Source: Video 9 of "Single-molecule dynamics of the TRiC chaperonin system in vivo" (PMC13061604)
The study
The authors track single molecules in living human U-2 OS cells to study how the chaperonin TRiC and its co-chaperone prefoldin interact with newly made proteins, using actin as the main client.

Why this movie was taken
It follows TRiC and fully translated actin at close range. Magenta is TRiC, HaloTag on subunit CCT4, labelled with JF646 so sparsely (about 3% of molecules) that spots are single complexes. Green is actin carrying a SunTag peptide array, seen through a GFP-tagged antibody fragment; an Xbp1u+ arrest sequence holds it on the ribosome to slow its diffusion. One merged panel, a small cropped and enlarged region. Two cameras recorded both colours simultaneously in TIRF, which sees only a layer under 500 nm deep, so spots can leave focus. Recordings used 50 ms exposures; the real time per movie frame is not stated and no clock is visible in the frames checked. Scale bar 500 nm according to the caption.

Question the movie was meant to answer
How does the position of a TRiC molecule relative to a translated actin spot change over time?

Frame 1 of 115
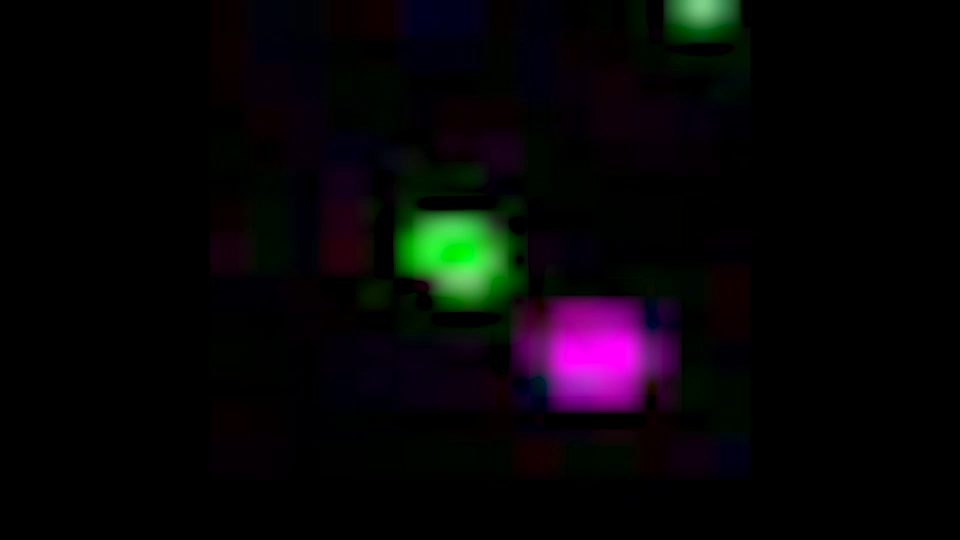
At the start, a single labelled TRiC and a translated actin are near neighbours but not together: their spots lie side by side, with centres more than a spot's width apart. TRiC is a double-ring ATP-driven chaperonin of 16 subunits, roughly 16 nm across. From other work, it takes in unfolded actin, often delivered by prefoldin, and closes its lid so the chain can fold inside the chamber. Actin depends on this to reach its native state.

Here the arrest sequence keeps finished actin tethered to its ribosome, so the client is a slow target while TRiC is free to come and go. The SunTag marks that client, possibly several chains on one mRNA, and the JF646 spot reports one CCT4-labelled TRiC. The test is whether TRiC approaches, moves with actin for a time, then leaves, or only passes by.

Both spots are compact, so each molecule moved little during the exposure, and a second actin spot sits at the edge of the region. The gap argues against this TRiC holding the central actin now. Because only about 3% of TRiC is labelled, an unseen complex could already occupy it. Even overlap would show proximity within the diffraction limit, not binding; shared motion over several frames would be stronger evidence.

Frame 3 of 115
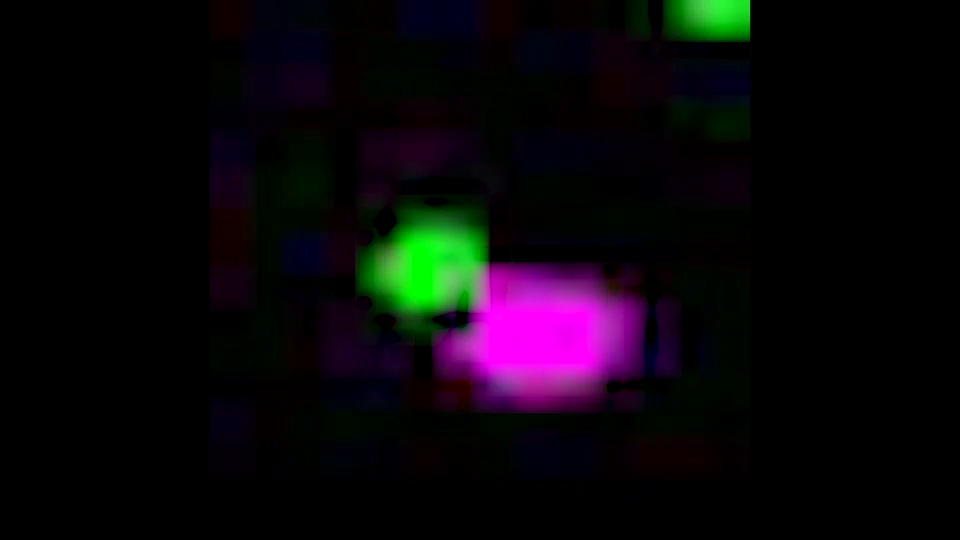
TRiC has moved closer to the tethered actin, in a single step after an unchanged frame 2. The centre-to-centre gap shrinks by roughly a fifth and the edges of the two spots now touch, but their centres remain clearly apart, so this is an approach rather than capture.

TRiC covers most of that distance, moving toward actin, while the actin itself shifts a smaller amount away. The edge actin does not share this leftward shift, which argues against the whole field drifting. Such a small step fits a diffusing TRiC sampling the space around the ribosome-bound chain. Whether it is freely diffusing or loosely held nearby, for example through prefoldin or the same polysome, cannot be told from one step.

The TRiC spot is also broader and brighter. The broadening may be movement during the exposure, and the brightening may reflect a position nearer the coverslip in the TIRF field; neither signals binding.

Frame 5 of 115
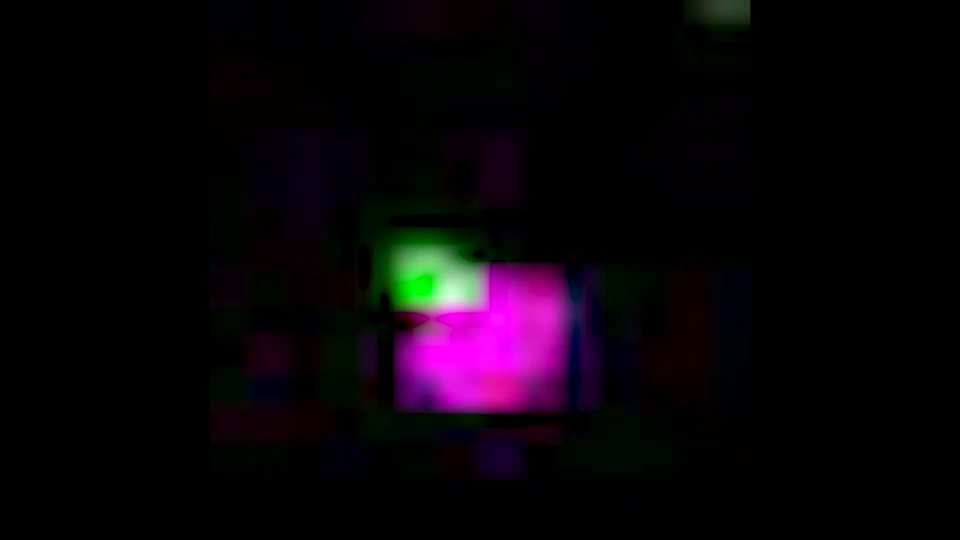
TRiC keeps closing on the same tethered actin. The gap between their centres falls to about half its previous size, and since frame 4 the two signals partly overlap where actin faces TRiC. TRiC makes most of the move, while actin shifts only slightly, as expected if the ribosome-bound client is slow and the chaperonin comes to it. Repeated inward steps fit a diffusive encounter or the start of a weak contact, perhaps through the actin chain or prefoldin, but chance diffusion could produce the same short run.

Association is not yet established. The centres remain offset, and TRiC's spot is still broad in frame 5, probably because it moved during the exposure rather than being firmly held. In frame 4 a faint extra TRiC signal lies beyond it at the region's edge, with a dip between the two, and is gone in frame 5: probably another complex passing, or a trace of TRiC's own movement. A lasting small separation, ideally with shared motion, would favour binding.

The edge actin dims abruptly by frame 4 and stays barely visible, probably because it is leaving the TIRF layer or the cropped region.

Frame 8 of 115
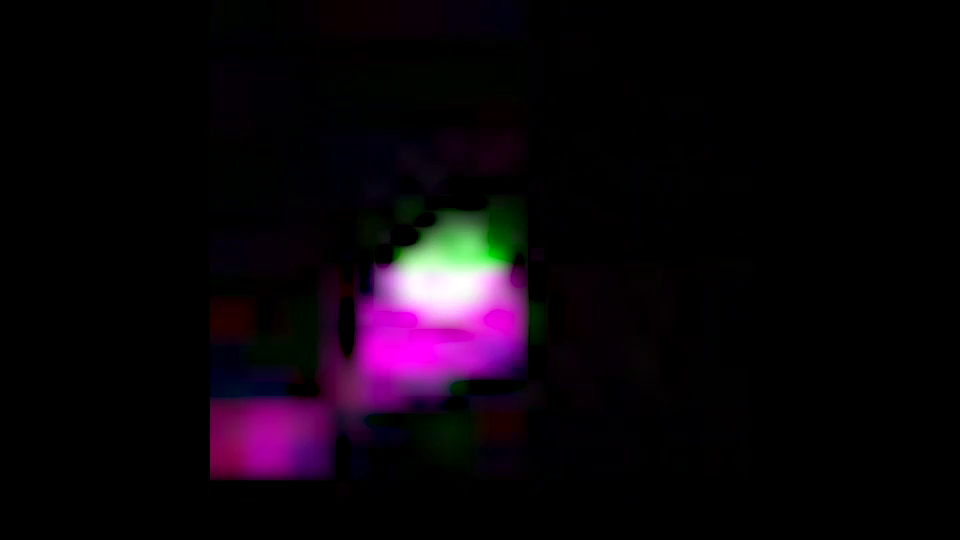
TRiC has now reached the tethered actin. It swings round from one flank by frame 6 so that the two line up, and their signals overlap broadly across the TRiC-facing half of the actin spot. In frame 8 the overlap persists and TRiC's centre is still slightly offset. Actin barely moves, so the chaperonin again makes most of the approach. Staying beside the client fits the start of an association, perhaps through exposed actin chain or prefoldin, but a slow diffusive encounter is not excluded. Nothing here shows whether actin is inside the chamber.

Frame 7 repeats frame 6 down to the background, so it is a duplicated movie frame and adds no dwell time; the unchanged frame 2 is the same.

A second labelled TRiC appears at the region's edge in frame 8, probably by diffusing in or entering the TIRF layer. Its peak is distinct from the central one. The dim edge actin persists through frame 7 and is lost in frame 8.

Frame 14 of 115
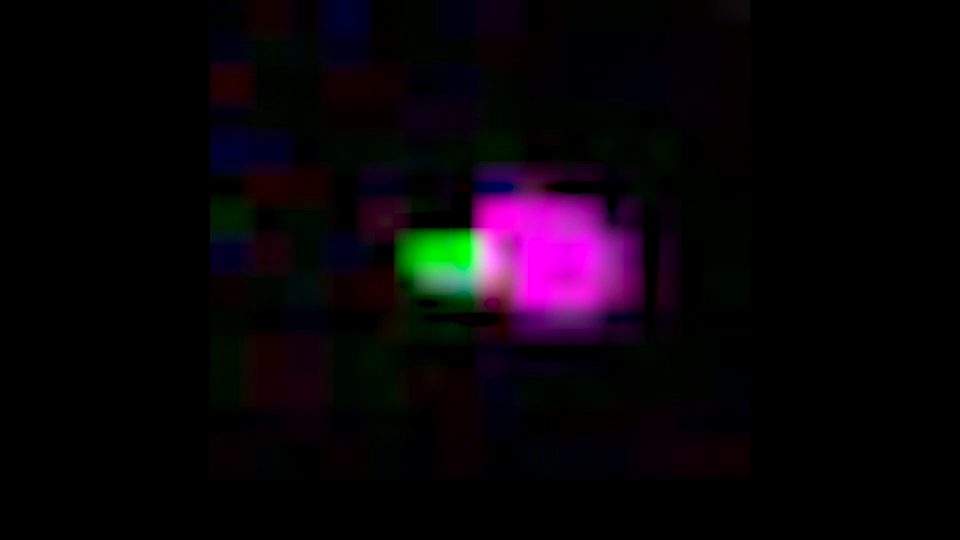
TRiC stays in contact range of the tethered actin for several frames, then begins to move off. From frames 8 to 13 it shifts around one side of the actin while the signals keep overlapping, most fully in frame 11. By frame 14 it has swung to the flank from which it first approached. The gap between centres is now nearly twice that in frame 8, leaving only a narrow overlap. Actin barely moves, so the chaperonin drives the separation.

With frame 12 repeating frame 11, the overlap spans about six distinct frames from frame 6. That is longer than a single-step pass, but TRiC's changing position without matching actin motion gives no sign of tight, shared movement. It fits loose confinement near the ribosome, probably through a flexible actin chain or prefoldin, or repeated chance encounters. Whether TRiC has released actin or only swung out on a tether is open, and a return would favour the tether.

The second TRiC is gone by frame 9, so its visit was brief.

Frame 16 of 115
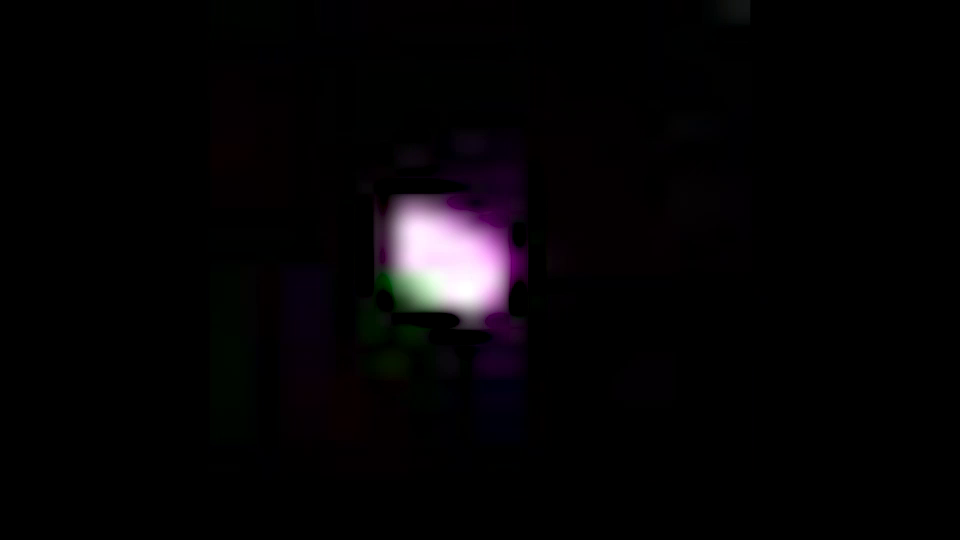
TRiC has returned to the tethered actin, and the two now coincide more completely than at any earlier point. The return is abrupt: in frame 15 TRiC is still out on the flank, slightly farther away than in frame 14, and one frame later that position is empty and its signal covers nearly the whole actin spot. Actin shifts little by comparison, so TRiC again makes the move.

This rapid return shows that the separation was not a lasting departure. It favours a flexible tether or local confinement over a single chance pass, although free diffusion could also bring TRiC back. It is probably the same complex, given the sparse labelling, but replacement by another cannot be excluded.

TRiC's spot has also become compact, consistent with reduced motion during the exposure, as expected if it is held more closely. One frame cannot establish binding or encapsulation; sustained overlap, especially with shared movement, would strengthen the case.

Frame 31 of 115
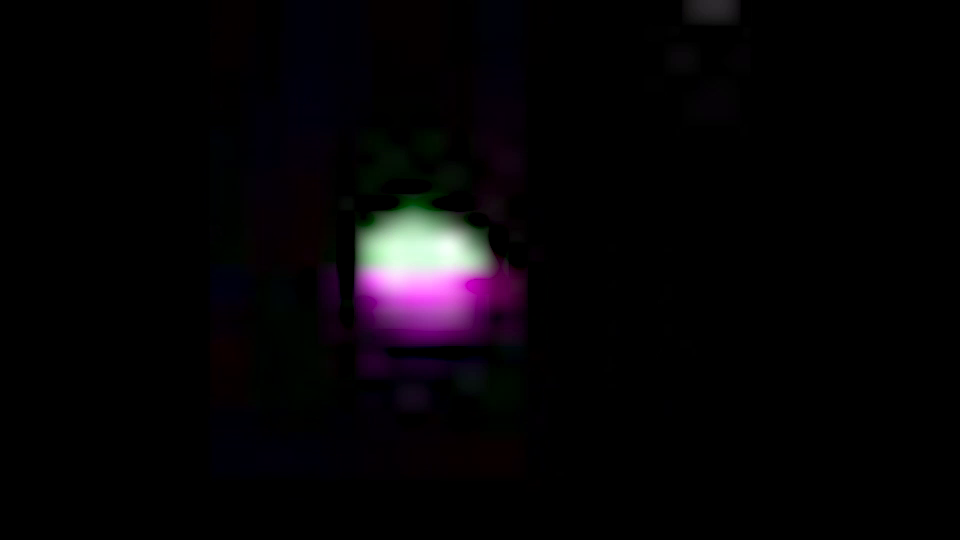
TRiC stays with the tethered actin instead of passing by, but it keeps changing position around it. The two signals overlap wherever actin is visible from frame 18 to 31, a much longer stay than the first contact. This strengthens the case for a lasting association, probably through the exposed actin chain, prefoldin or the polysome. Repeated rebinding or exchange with another labelled TRiC remains possible.

The near-complete coincidence of frame 16 does not last: by frame 18 TRiC's spot is broad again, so its brief compactness was weak evidence for tight holding. TRiC lies mainly on one flank through frame 26, swings to the side in frames 28 and 30, and by frame 31 has crossed to actin's opposite flank while actin moves little. That mobility fits a flexible link better than a rigid complex, and shared motion is still not clear.

Actin almost vanishes in frames 19 and 21 but is bright in frame 20 between them and again from frame 23. Such frame-to-frame flicker probably reflects movement in depth within the TIRF layer rather than a folding step.

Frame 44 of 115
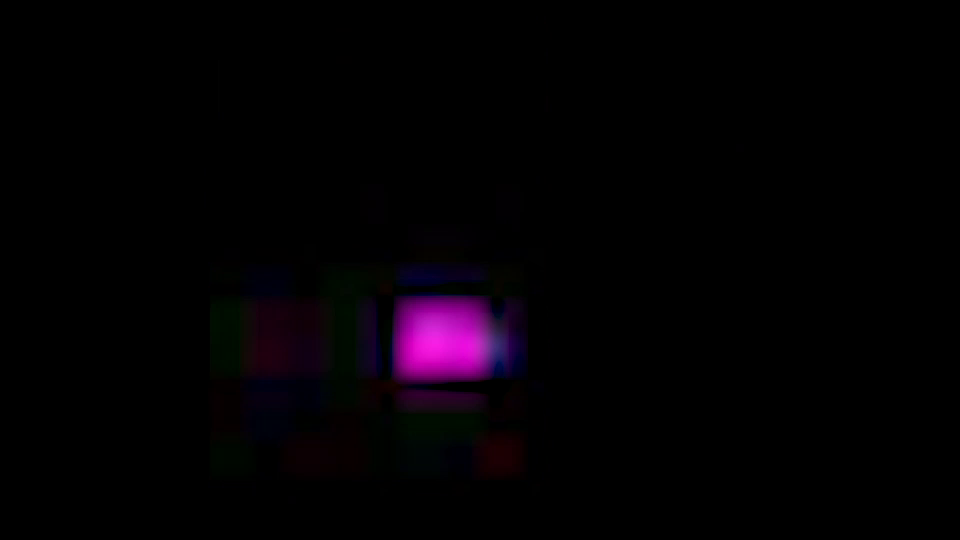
TRiC draws away from the tethered actin but stays right beside it, and its signal drops sharply as it does so. The two overlap broadly in frame 33, part to a narrow contact in frame 34 and overlap again in frame 35. In the next step, to frame 36, they separate fully and the centre-to-centre distance more than triples. TRiC does most of the moving, and through frame 43 it hovers on that flank with the edges touching or nearly so. Lingering there instead of diffusing away fits a loose tether or local confinement, but TRiC may equally have released actin and still be nearby.

From frame 35 TRiC is a small, compact spot with roughly a quarter of its earlier total signal, and in frame 38 it nearly vanishes. It has probably moved deeper in the TIRF layer, but a different labelled complex could have taken its place, so the hovering TRiC is not certainly the one that contacted actin before.

In frame 44 actin's signal is gone while TRiC remains, only slightly farther out. A SunTag carries many GFP-labelled antibody fragments, so sudden bleaching is unlikely; actin has more probably left the TIRF layer. If so, TRiC did not follow it in depth, which counts against rigid binding. One frame does not prove dissociation, since actin dimmed and recovered earlier.

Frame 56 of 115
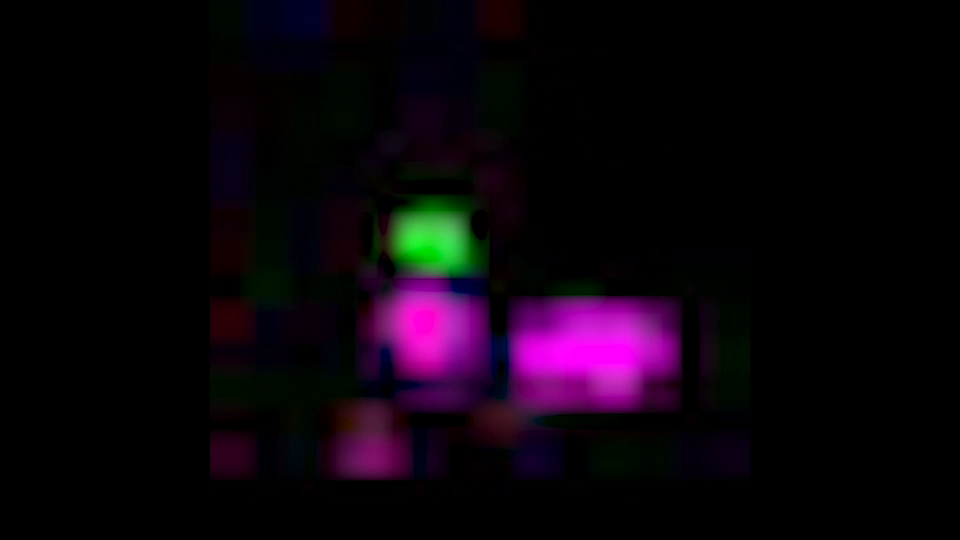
The tethered actin is back by frame 45, close to where it vanished, and TRiC is still beside it. Actin therefore did not leave for good, and its loss in frame 44 was probably a brief excursion in depth.

TRiC then stays mainly on the same flank through frame 56, usually with edges touching or slightly apart, but this is broken by one brief full encounter. The two approach and partly overlap in frame 51, merge into a single mixed spot midway between their usual places in frame 53, with nothing left on the flank, and are apart again in frame 54 at nearly their former distance. A meeting and parting within single steps fits loose retention near the ribosome that lets the partners come together repeatedly, although chance diffusion in a confined space would do the same. The pair also shifts sideways in the same direction between frames 46 and 48, and again between 50 and 51, but the steps are small and sample drift could produce them. Actin dims in frame 50 while TRiC stays bright, which again argues against rigid coupling in depth.

In frame 56 another labelled TRiC signal appears beside the first, without touching actin. It is about twice as bright in total as the TRiC beside actin, and its elongated shape suggests a complex moving during the exposure, or two close together. A fainter one shows at the region's edge.

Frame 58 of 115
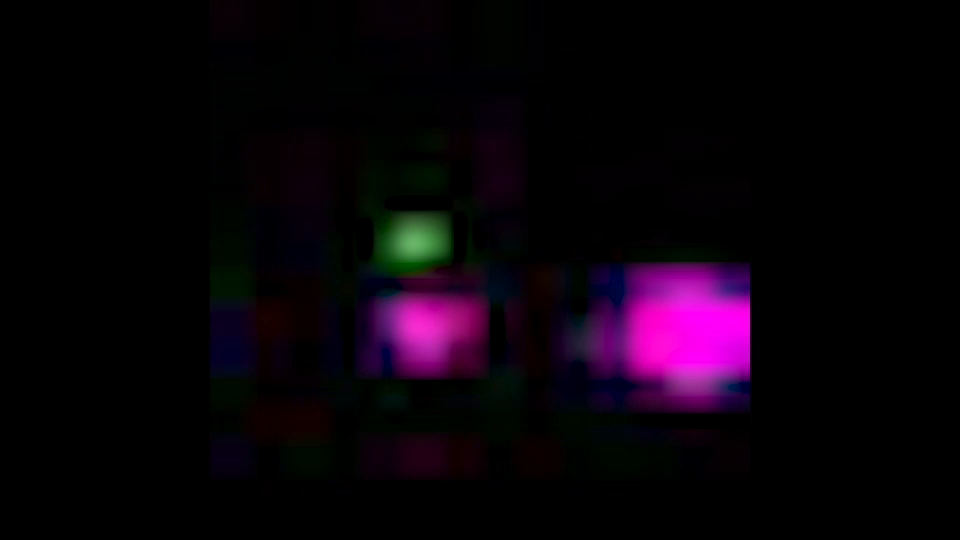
The TRiC beside the tethered actin stays put while the newly arrived TRiC moves away, so one movie step contrasts a retained complex with a mobile one. After frame 57, which duplicates frame 56, the newcomer jumps by at least the distance separating the first TRiC from actin and reaches the edge of the region. The first TRiC hardly moves in that same step and keeps nearly the same separation from actin. This favours local retention, probably by a flexible link to the chain, prefoldin or the polysome, although one step from one neighbour is a small comparison, and the two signals still do not overlap.

The newcomer moves along the direction in which its signal was stretched in frame 56, which supports a single complex moving during the exposure, without excluding two; its full shape can no longer be judged because the region's edge cuts it. It is over three times as bright in total as the TRiC beside actin, which probably sits deeper in the TIRF layer. The newcomer never overlaps actin, so there is no sign that it engaged this client.

Actin dims again while its neighbouring TRiC fades less, probably another small shift in depth.

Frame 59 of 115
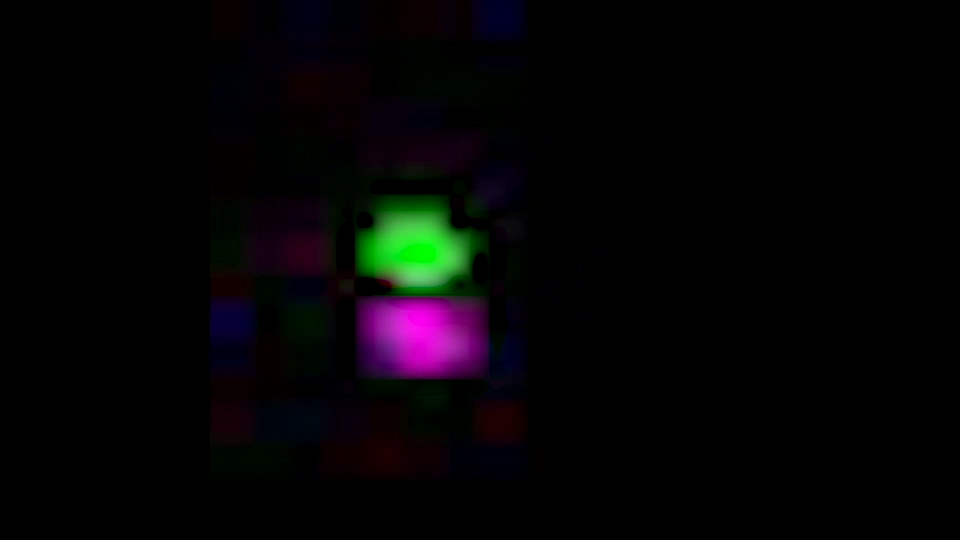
The newcomer TRiC is out of view, while the first TRiC stays beside the tethered actin. The newcomer was already at the edge of the region and moving outward in frame 58, so it probably diffused out sideways, though leaving the TIRF layer or bleaching would look the same. It was seen in only two distinct frames and never overlapped actin. The first TRiC, by contrast, barely shifts and keeps to the flank held since frame 36 apart from the brief merging in frame 53, which adds to the case for local retention near the ribosome.

Actin regains its brightness at nearly the same place, so its dimming was again temporary and says nothing about folding or release. TRiC brightens too, by roughly 40%, which would fit both moving in depth together, but one step cannot show coupling. Their edges now meet while their centres remain clearly apart, so TRiC is adjacent to the client, with no sign of closer engagement.

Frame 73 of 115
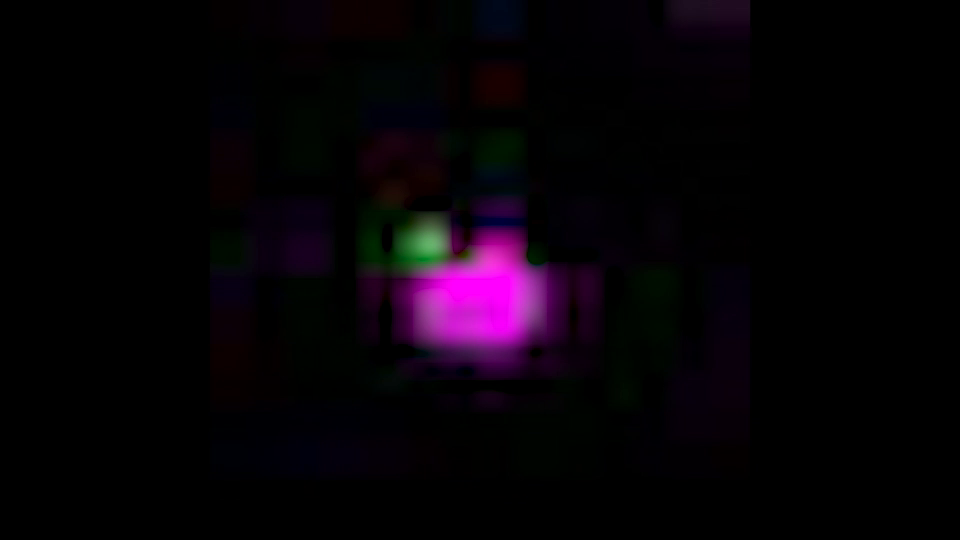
TRiC stays beside the place of the tethered actin throughout, still without coinciding with it, so loose retention near the ribosome persists. Its position remains flexible: relative to actin, TRiC lies off to one side in frame 61 and to the other by frame 73, where its signal also reaches along actin's flank. The gap narrows in frames 63 to 65 and 68 and widens in frame 66 without any lasting approach or escape.

Actin is lost altogether in frames 69 and 70, dim just before in 68, and returns in frame 71 near its old place, while TRiC stays bright and does not move away. It dims once more by frame 73. Actin has probably moved in depth without TRiC, or a different actin has come to the same spot; neither shows folding. The pair also moves in opposite sideways directions into frame 61 and again into frame 73, so the earlier hint of shared motion now looks weak.

TRiC's signal changes too. Between frames 70 and 73 it grows broader and rises by about half, ending more than twice its level for most of the hovering. TRiC has probably moved closer to the coverslip, but a second labelled complex within the same blurred signal is possible.

A bright labelled TRiC is back at the region's edge in frame 60, and other TRiC and actin signals come and go there afterwards. None visibly contacts the central actin.

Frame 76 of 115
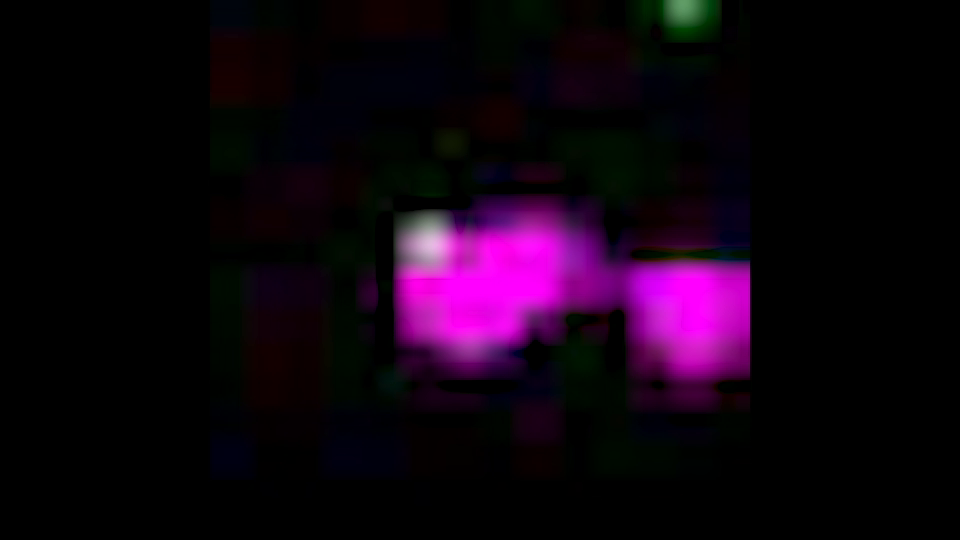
TRiC stays at the tethered actin, and by frame 76 its signal reaches farther onto it. In frames 74 and 75 actin is bright again, so its dimming was temporary, whereas TRiC keeps the broad, brighter spot it gained by frame 73. TRiC lies against one flank in both frames. In frame 76 actin dims once more and the two signals mix across its small spot, while TRiC spreads along two sides. The retained complex may be moving within the exposure, still near its client, but its brightest part remains off actin, so this is not the coincidence of frame 16.

More labelled TRiC enters in frame 75 as a long smear at the region's edge, as expected of a mobile complex or two close together. In frame 76 one compact signal remains near that edge, and the central TRiC has gained a lobe facing it and roughly doubled in signal. A newcomer has therefore probably joined the central signal, making it harder to say which complex is near actin. Another actin appears at the region's edge, contacting neither.

